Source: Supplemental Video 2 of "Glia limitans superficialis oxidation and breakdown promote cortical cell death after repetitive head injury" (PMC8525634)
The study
The authors make mild compression injuries through a thinned patch of skull in mice, once or twice 24 h apart, and study the brain surface and the cells there by intravital two-photon microscopy.

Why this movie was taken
To compare peripheral myelomonocytic cells between treatments. Mice are LysM-gfp/+ reporters: green is LysM-GFP (myelomonocytic cells), red is Evans blue injected i.v. (vessels). Parts play one after another: control IgG reinjury, then reinjury with antibodies against the adhesion molecules LFA-1 and VLA-4, given 6 and 22 h after the first injury. The legend also lists a single-injury part first; whether it is in this file is unsure. All were imaged 30 h after the first injury. Top panel: xy maximum projection; bottom: side view (xz or yz). The printed clock is min:sec and probably restarts with each part. Scale bar 40 µm.

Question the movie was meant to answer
How many green cells are present, where are they, and how do they behave in each treatment?

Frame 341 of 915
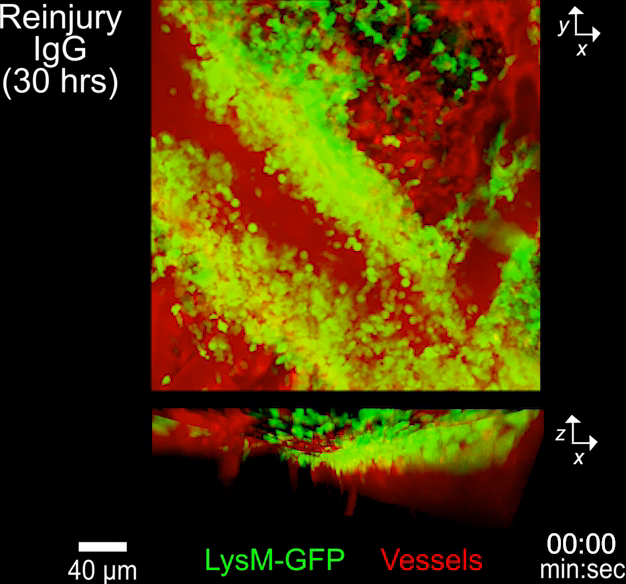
The system is the injured brain surface: meninges with their blood vessels, overlying cortex fed by penetrating vessels. LysM-GFP marks myelomonocytic cells, mainly neutrophils and monocytes, plus some macrophages; Evans blue binds plasma albumin (PMC3292978), so it fills vessels and shows leakage where the barrier fails. In many inflamed tissues, activated endothelium displays ICAM-1 and VCAM-1, which leukocytes grip through LFA-1 and VLA-4 to arrest, crawl and exit. The experiment asks whether blocking both integrins changes the response to a second injury; this IgG control shows recruitment with adhesion intact.

Six hours after reinjury, the tissue is heavily infiltrated. Hundreds of LysM-GFP cells pack into thick bands flanking broad dye-filled tracts and cover about 56% of the field, against 8 to 24% in the single-injury field that opens the file. Separate round cells, about the size of blood leukocytes, lie at the band edges. In side view the cells form a superficial layer, while dye-filled columns, probably penetrating vessels, continue below it nearly free of GFP. They therefore sit at or near the surface, in the meninges and possibly the outermost cortex; nothing here labels that border. Where bands overlap dye, cells could be adhering inside large vessels, gathered around them, or sitting in leaked plasma; projection cannot separate these. Cells over a dye-poor patch are better candidates for extravasated ones. Motility cannot be judged from this single time point.

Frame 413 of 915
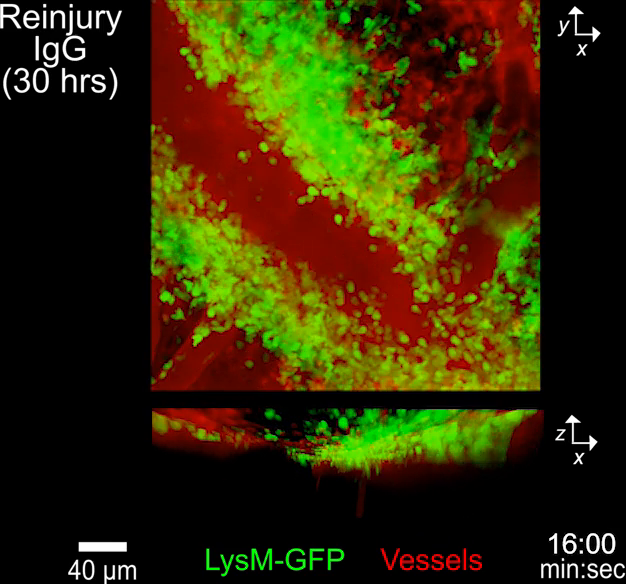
The myelomonocytic cells hold their dense bands for 16 minutes while rearranging at their margins, as expected of a largely adherent population with some mobile cells. Round cells at the band edges change position and number, and the dye-filled tract between the bands becomes wider and emptier of cells. Cells may be crawling back into the bands or detaching into the blood; the sampling is too sparse to choose. The smooth, cell-poor centre favours a large meningeal vessel with leukocytes along or just outside its wall, though projection still leaves the side of the wall unresolved.

Elongated cells lie along a narrow vessel beside the lower band, a shape suggesting crawling. One GFP cell sits in a penetrating column from about 3 to 11 minutes, so this compartment is not entirely excluded. Deep dye and that column then fade, and the field shifts slightly, so neither that cell's departure nor part of the apparent clearing is certain.

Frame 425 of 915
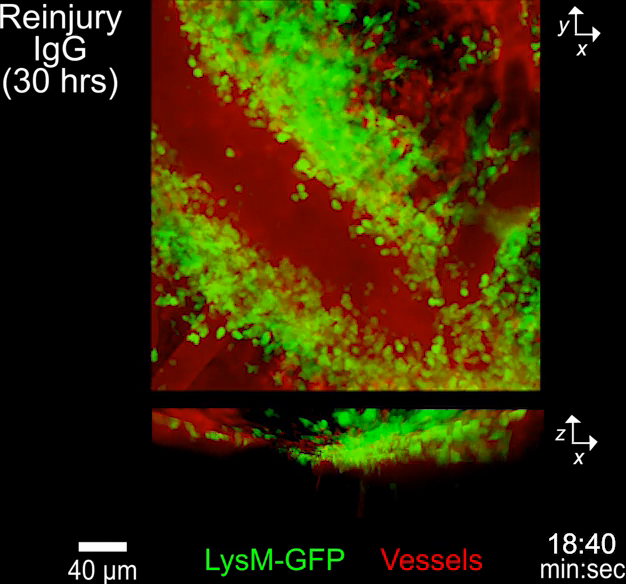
Single myelomonocytic cells are holding on at the edge of the large tract rather than being carried along it, which fits cells that are adherent or lodged in tissue. A trio beside the upper band keeps its place from 17:20 to 18:40, as does a lone cell over the dye-filled centre, while another nearby cell shifts only about 7 µm. Cells carried in flowing blood would be gone within one 80-second step, so these are probably gripping the vessel wall or sitting just outside it; locally stalled flow would look similar.

Turnover is quicker where the tract meets the lower band. A loose scatter of round cells still lies there at 17:20, but most have left by 18:40, leaving a cell-poor tongue of dye with cells packed beside it. Crawling into the band and detachment remain equally possible. The elongated cells along the narrow vessel have largely gone too, so not every contact is lasting. The dense bands persist.

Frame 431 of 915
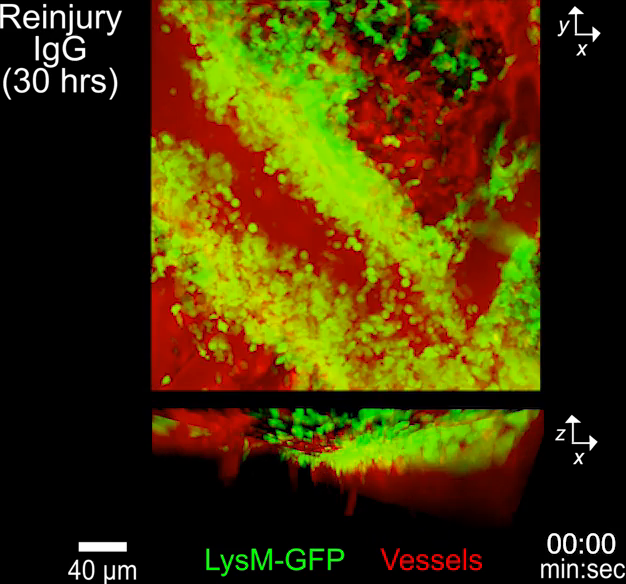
The myelomonocytic cells have not re-gathered in seconds. The clock restarts at 00:00 under the same IgG label, with the same vessels and cell bands, so this is the same recording replayed from its beginning, and the apparent refilling of the tract is not recruitment.

Read in true order, from 00:00 to 18:40, the sequence shows net thinning: GFP cover falls from about 56 to 44% of the field. Round cells first crowd both edges of the tract and scatter across its junction with the lower band; later the cell-free lumen-like channel is clearly wider, about 80 µm instead of 50, mostly through loss of these peripheral cells, while the band cores persist. This fits a firmly held majority with a looser fringe that detaches or crawls away. Evans blue also dims and the tissue rises several micrometres through the imaged depth, which could carry the most superficial cells out of view and exaggerate the loss. Cells over the dye-poor patch lack dye overlap at both times, supporting an extravascular position there.

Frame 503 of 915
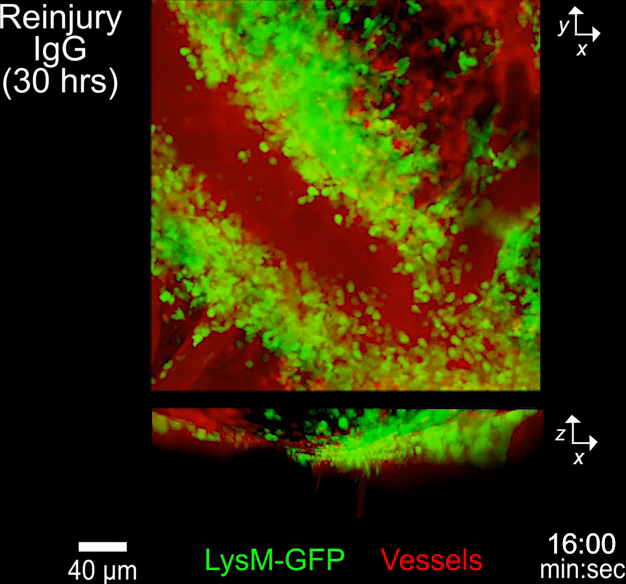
The replay shows that myelomonocytic cells clear from the channel gradually. Loose cells still crowd the junction with the lower band at 05:20, covering about two thirds of it; by 10:40 they have separated into individual round cells over half of it, and by 13:20 to 16:00 a nearly cell-free tongue of dye runs through. Cells leaving one or a few at a time fits a changing balance of attachment, crawling and detachment better than sudden flushing.

Thinning is uneven. The upper band recedes from the channel but also spreads some 30 µm into the mottled tissue on its far side, well beyond the field shift, so some cells may redistribute outward rather than being lost. The movie does not show any cell crossing the vessel wall. In side view the most superficial GFP cells become sparser while the dye's lower margin rises, so a slow upward shift of the tissue through the imaged volume could contribute. Even under IgG, the infiltrate is dense and persistent but not static.

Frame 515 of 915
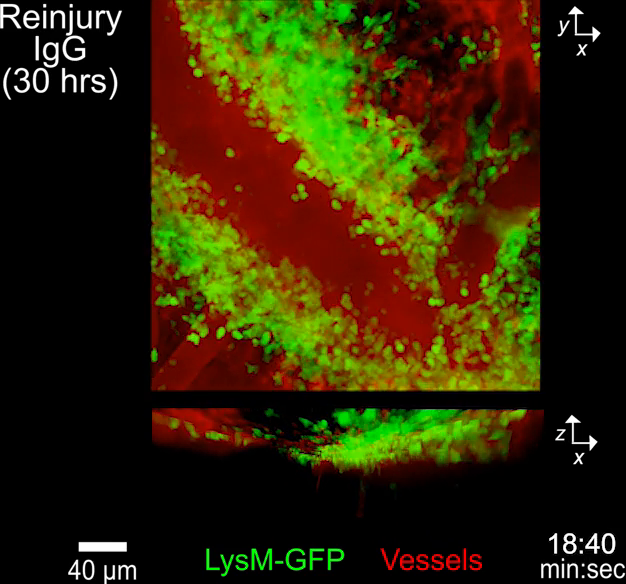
Myelomonocytic cells keep exchanging places at the channel's edge while the packed bands hold. From 17:20 the movie repeats an interval already described, so the new step is 16:00 to 17:20. Across it, the opening at the junction with the lower band pauses: cells cover about a quarter of it at both times, with a few round cells lying in it again at 17:20, then at 18:40 it is clearer and reaches further. Cells seem to enter and leave while the balance tips toward leaving. Crawling, detachment and reattachment would all look like this at 80-second sampling.

A small cluster beside the upper band stays close to its 16:00 site, so some contacts probably last over two minutes. In side view, the formerly continuous GFP sheet near the junction breaks into separate cells with dye between them, supporting local loosening, though depth drift may add to it. No cell visibly crosses a vessel wall.

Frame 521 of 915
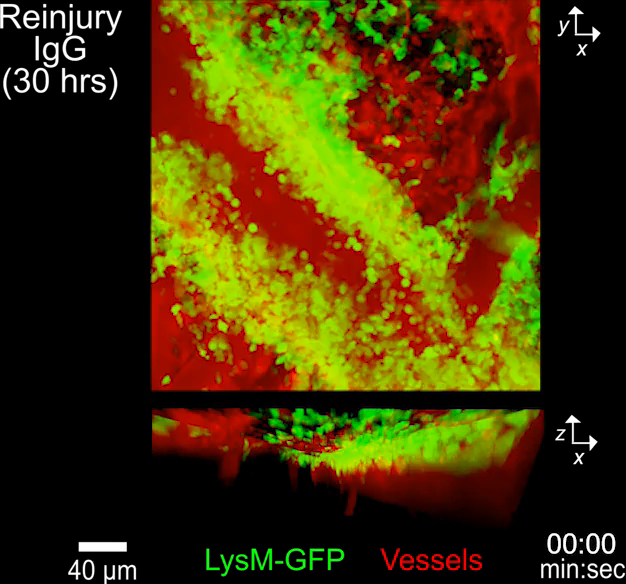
Myelomonocytic cells have not surged back into the channel. The clock has returned to 00:00 under the same IgG label, with the same vessels and dye-poor patch, so the recording is replaying again and the sudden refilling is not recruitment.

The restart does sharpen where the cells sit. At 00:00 most band cells overlap Evans blue, while those over the dye-poor patch carry GFP alone. By 18:40 GFP-dominant signal has broadened in the upper band. Some cells may have shifted from the plasma-filled compartment into tissue, but the dye also dims, which alone would reduce overlap.

In side view at 00:00, most GFP lies above the deeper dye. The cells that later thin out were therefore probably along the vessel's sides or roof, where a slow rise of the tissue out of the imaged depth would also tell, although signal weakening with depth could hide deeper ones. This remains the control, so it says nothing yet about integrin blockade.

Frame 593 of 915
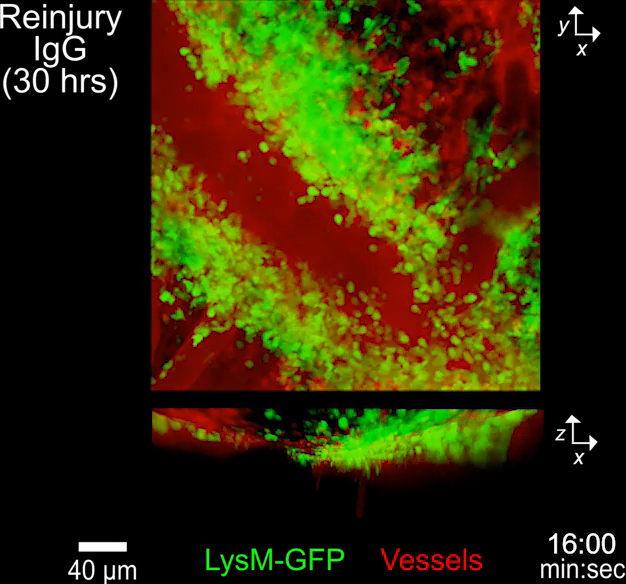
The myelomonocytic cells are repeating the IgG sequence from 00:00 to 16:00, so nothing here adds a new time point or bears on integrin blockade. The replay does show that the two bands behave differently. The upper band recedes from the channel and spreads on its far side, but the lower band mainly narrows: its channel edge draws back while its outer edge shows no matching advance beyond the field shift. Outward redistribution may therefore apply to the upper band only. Lower-band cells more likely detached into the blood, crawled along the vessel or left the imaged depth, though none is caught doing so.

Timing helps a little. Cells at the lower junction first become slightly denser, stay crowded through 05:20, and then leave steadily, from about 67% cover to 48% at 10:40 and 27% at 16:00. Evans blue at depth and the tissue's slow rise change from the very start. Depth drift or dye loss alone therefore explains the delayed clearing less well than weakening attachment, perhaps with rising flow. Dense band cores still persist.

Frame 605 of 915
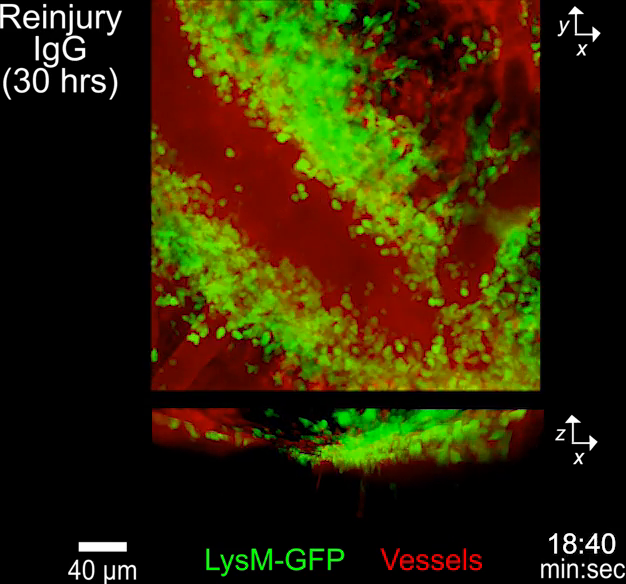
The myelomonocytic cells replay the last 160 seconds of the IgG sequence, so this is not new behaviour, but it shows that loosening is not confined to the main channel. The upper band ends in a wedge between that channel and a smaller dye-filled space. As the main junction opens, round cells between the two spaces also thin out, and the wedge shrinks to a narrow strand. Loss on both sides probably reflects weakening attachment or changing flow where vessels meet, although a shift in depth could affect both.

The lower band's outer edge does not advance, but by 18:40 several separate, GFP-dominant round cells stand out along it near the narrow vessel. They could be moving outward or simply becoming resolvable as their neighbours leave. Dense cores persist, and no vessel-wall crossing is visible.

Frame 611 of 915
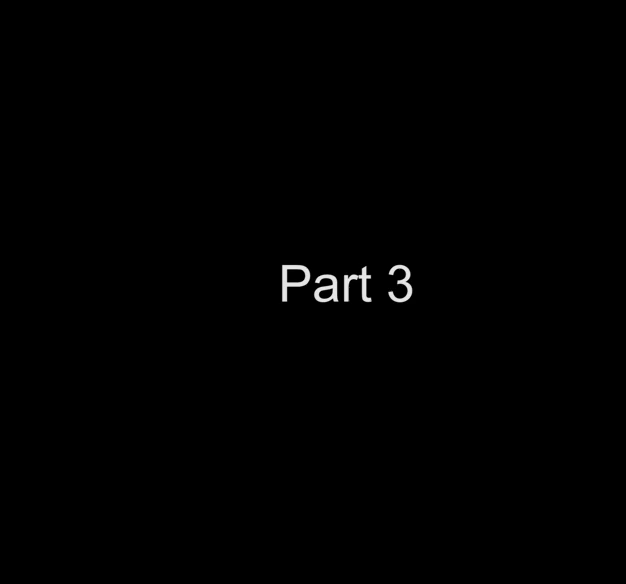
The myelomonocytic cells show no new behaviour here: the IgG recording holds on its 18:40 state, with dense bands beside a largely cell-free channel, and then gives way to a "Part 3" title. The file opened with a single-injury Part 1, so the IgG recording was Part 2 and integrin blockade should come next.

The single-injury field gives the baseline: fewer cells, many of them GFP-only over dye-poor tissue, building up over 18:40 while the IgG bands thinned. The antibodies were given 6 and 22 h after the first injury, so blockade began before the second injury at 24 h and could limit recruitment to both. If LFA-1 and VLA-4 are needed for firm arrest, the next part should show fewer cells along vessel walls and over dye-poor tissue. If cells instead line the vessels but are missing from tissue, exit would be the more affected step. Persistent dense bands would point to other adhesion molecules or to cells that arrived before treatment. Different animals and fields will limit direct comparison of counts.

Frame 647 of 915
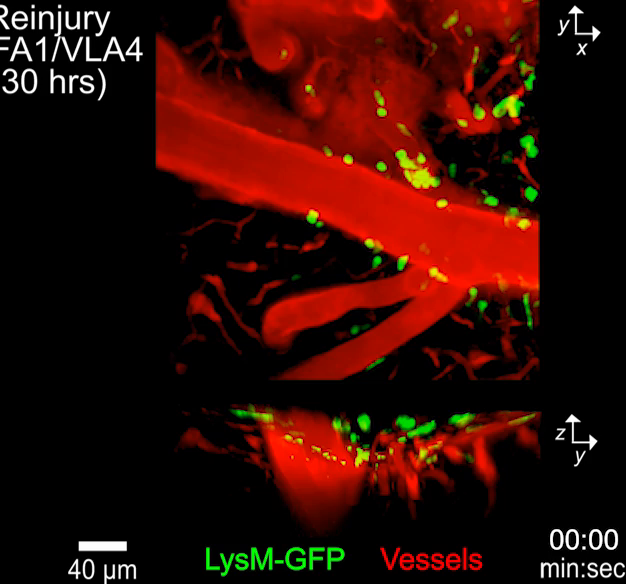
With LFA-1 and VLA-4 blocked, the reinjured brain surface holds far fewer myelomonocytic cells: several dozen scattered LysM-GFP cells replace the packed bands of the IgG field, covering about 3% of it. That is sparser even than the single-injury field. A large dye-filled vessel, about 60 µm wide with two branches joining it, has only single cells and small groups along its edges, and its centre is nearly bare. This fits the integrins being needed for arrest, the step before exit, although this is a different field and probably a different animal.

Recruitment is not abolished. About a dozen cells cluster against one side of the vessel, overlapping a hazy dye-filled area that could be leaked plasma or an adjoining vessel. Other cells show GFP alone over dye-poor tissue, so some have probably left the blood, through incomplete blockade, other adhesion molecules or arrival before treatment. In side view most are superficial, but a row of small dye-overlapping signals descends across the large vessel, perhaps along its wall. This first time point cannot show motility.

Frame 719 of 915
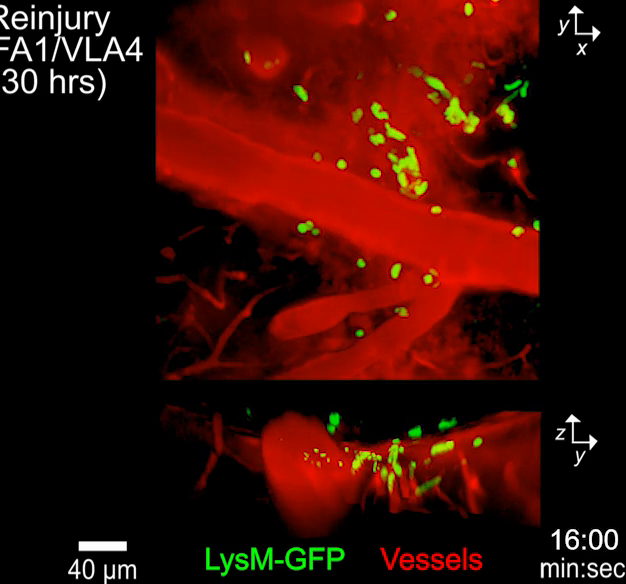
Myelomonocytic cells remain sparse under LFA-1/VLA-4 blockade, but the residual population shows both holding and movement. Several round cells along the large vessel keep their places for 16 minutes apart from a shared field shift. Such cells are probably attached or lodged beside the wall, so the blockade has not removed every stable contact.

Elsewhere cells look motile. The cluster beside the vessel draws out into a chain of elongated cells, and a second group gathers in the hazy tissue from about 08:00. At the branch point a cell separates from a held neighbour at 12:00 and can be followed at every step to 16:00, covering about 22 µm from 13:20, a plausible crawling speed. From 10:40, a column of GFP cells becomes prominent in side view, perhaps along a penetrating vessel.

Evans blue haze builds beside the vessels mostly within the first 7 minutes and then fades with the lumen. Near small vessels two dye swellings brighten, one holding a GFP cell from 02:40 to 05:20, and by 08:00 both have spread into dim haze and that cell is gone. Focal leakage would fit, but small vessels also drop out and others appear there, so a local change in depth may contribute.

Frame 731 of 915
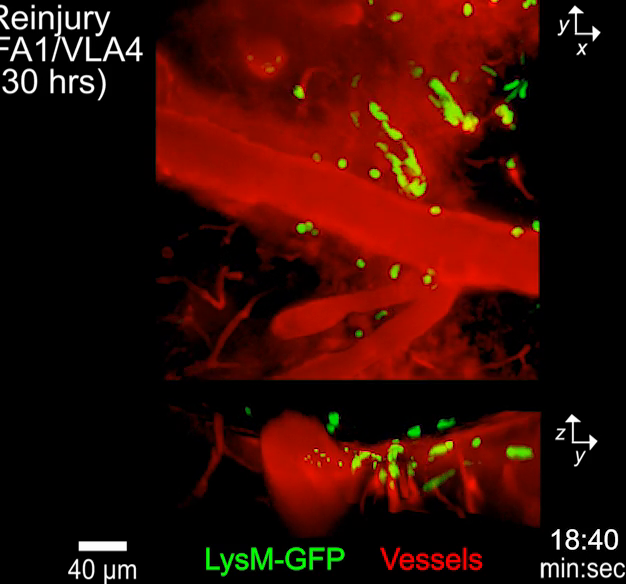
The residual myelomonocytic cells under LFA-1/VLA-4 blockade now fall into two kinds: stable ones along the large vessel and mobile ones beside it. Most of the single cells along its edges hold their places from 16:00 to 18:40, while its centre stays bare, so some attachment survives or these cells are lodged outside the wall.

Near the branch point, a lone cell moves about 17 µm in one direction, nearly all of it by 17:20, and then slows to a few micrometres in the next step. Continuing a straight path and then slowing is what a crawling cell would do, though it does not say which molecules support it.

The dense group beside the vessel rearranges into two near-parallel files of elongated cells meeting near the large vessel. They are probably following a small vessel's wall, a perivascular space or another tissue track. Another file beside them is prominent at 17:20 but largely gone by 18:40; held superficial cells keep their depth over these minutes, so quick turnover is likelier than a depth shift. Exit from the blood remains unseen, and there is no build-up approaching the IgG bands.

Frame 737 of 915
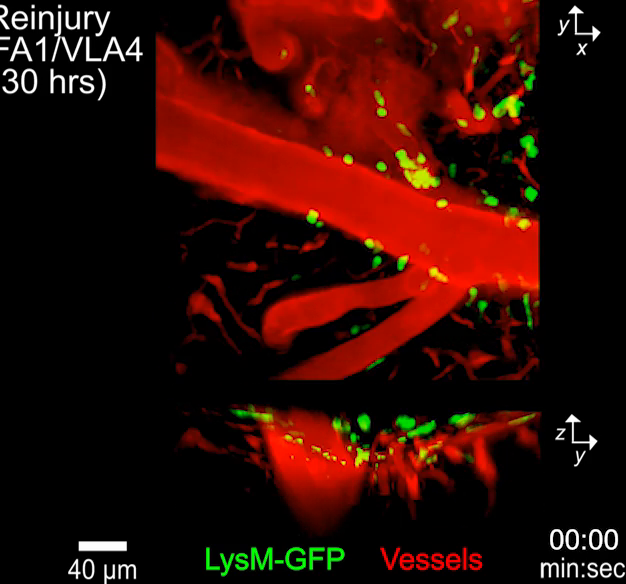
The myelomonocytic cells have not snapped back into a tight cluster: the blockade recording restarts at 00:00, and the label and vessels are unchanged. Comparing its two ends separates lasting contacts from turnover. At least six cells along the large vessel occupy matching sites at both, offset only by the shared field shift of roughly 8 µm. They were probably held for nearly 19 minutes, so attachment or lodging beside the wall persists despite LFA-1/VLA-4 blockade.

The cluster's base also stays beside the vessel, while elongated cells come to extend from it into files. GFP-only cells in dye-poor tissue past the branch point are gone by 18:40, having crawled away or left the imaged depth.

Evans blue haze already lies on one side of the large vessel at 00:00, but other tissue between vessels is dark; by 18:40 haze reaches that tissue too and runs through much of the side-view depth. Plasma leakage would fit, though two end points cannot exclude a change in tilt or depth. Even with fewer adherent cells, the barrier here may be leaky.

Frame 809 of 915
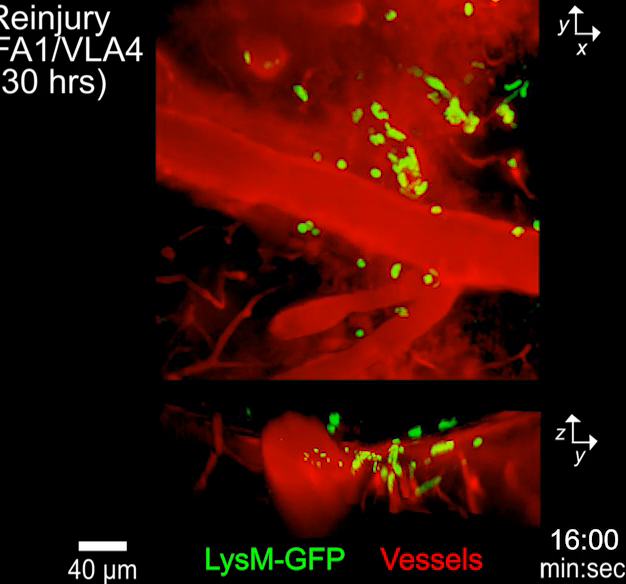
The myelomonocytic cells replay the blockade sequence from 00:00 to 16:00, which shows that much of the visible change falls in the first 8 minutes. GFP-only cells past the branch point persist through 05:20, mostly disappear by 08:00, and the last faint ones are gone by 12:00, as one set of small vessels there gives way to another. Superficial cells that persist beside the large vessel sink only about 2 to 3 µm early on and then keep their depth, so a general upward shift cannot have carried the others out; crawling or a local tilt are both possible. Haze beside the vessels builds over the same early minutes and then fades, so the case for ongoing leakage is weak.

Individual cells are more reliable. Between the two branches, two adjacent GFP signals about 11 µm apart, either one elongated cell or two, give way to a single round one by 04:00, which holds its place through 16:00, a probable arrest. At the vessel edge, two cells hold from 00:00 to 13:20 and then leave within one 80-second step, while a third that arrived at 12:00 remains. Residual attachment under LFA-1/VLA-4 blockade can therefore be lasting and still end abruptly.

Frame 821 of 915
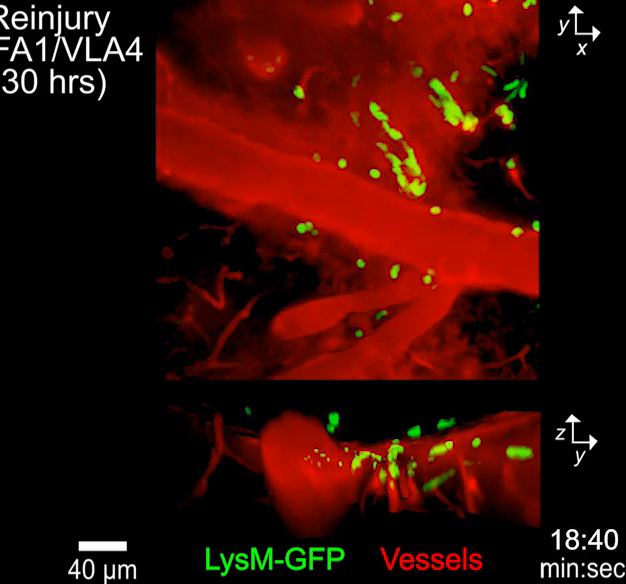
The residual myelomonocytic cells replay the last 160 seconds under LFA-1/VLA-4 blockade, so this is not new behaviour, but it separates held, travelling and briefly present cells. At least eight cells along the large vessel keep their sites. Between the branches, the lone cell travels about 17 µm while its neighbour stays put, so its movement is real, probably crawling, and not drift.

In the cluster, the base stays anchored beside the large vessel while loose round cells give way to slender files, and the second group tightens into a compact rod. The side file fills in along a curve at 17:20 and by 18:40 is reduced to dim remnants at its ends, while neighbouring files remain bright. Slow passage through a small vessel without lasting arrest would fit, since held superficial cells show no general depth shift over these minutes.

In side view, GFP signal appears at the far margin, probably cells entering at the edge of the field. Overall, cells remain few, and none is seen crossing a vessel wall.

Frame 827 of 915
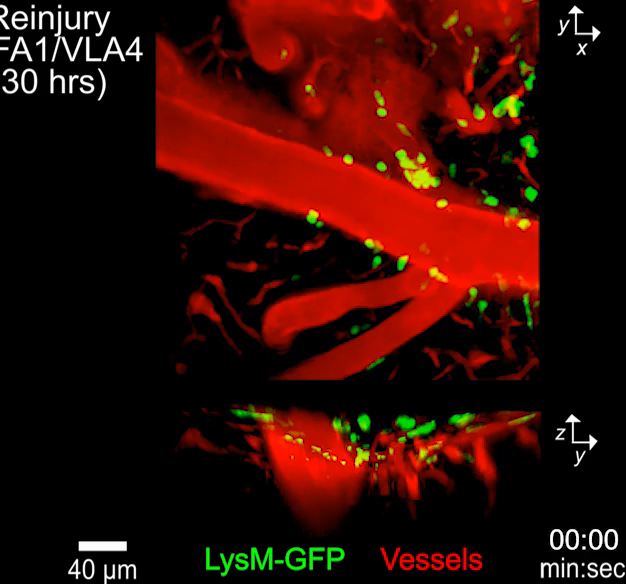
The myelomonocytic cells have not scattered again: the LFA-1/VLA-4 blockade recording restarts at 00:00 with the same vessels. Comparing its ends shows that loss is selective. Most dye-overlapping cells along the large vessel match across nearly 19 minutes after allowing for the shared shift. Cells in the dye-poor tissue on the branch side are all missing at 18:40, those on the other side are about halved, while the cluster has extended into files.

The large vessel seems cut off at the top of the side view at 00:00, but its rounded roof appears by 18:40. A simple upward shift would not expose that roof while removing superficial cells, so local tilt, cell migration or both are more plausible.

Several GFP-only cells lie above the dye-filled layer at both ends, some at unchanged sites, probably in the meninges outside blood vessels. Blockade therefore leaves some apparently extravascular cells, whose route and arrival time remain unknown. In cerebral malaria the same antibody pair displaced T cells from the brain-vessel lumen but spared extravascular ones (PMC5131904).

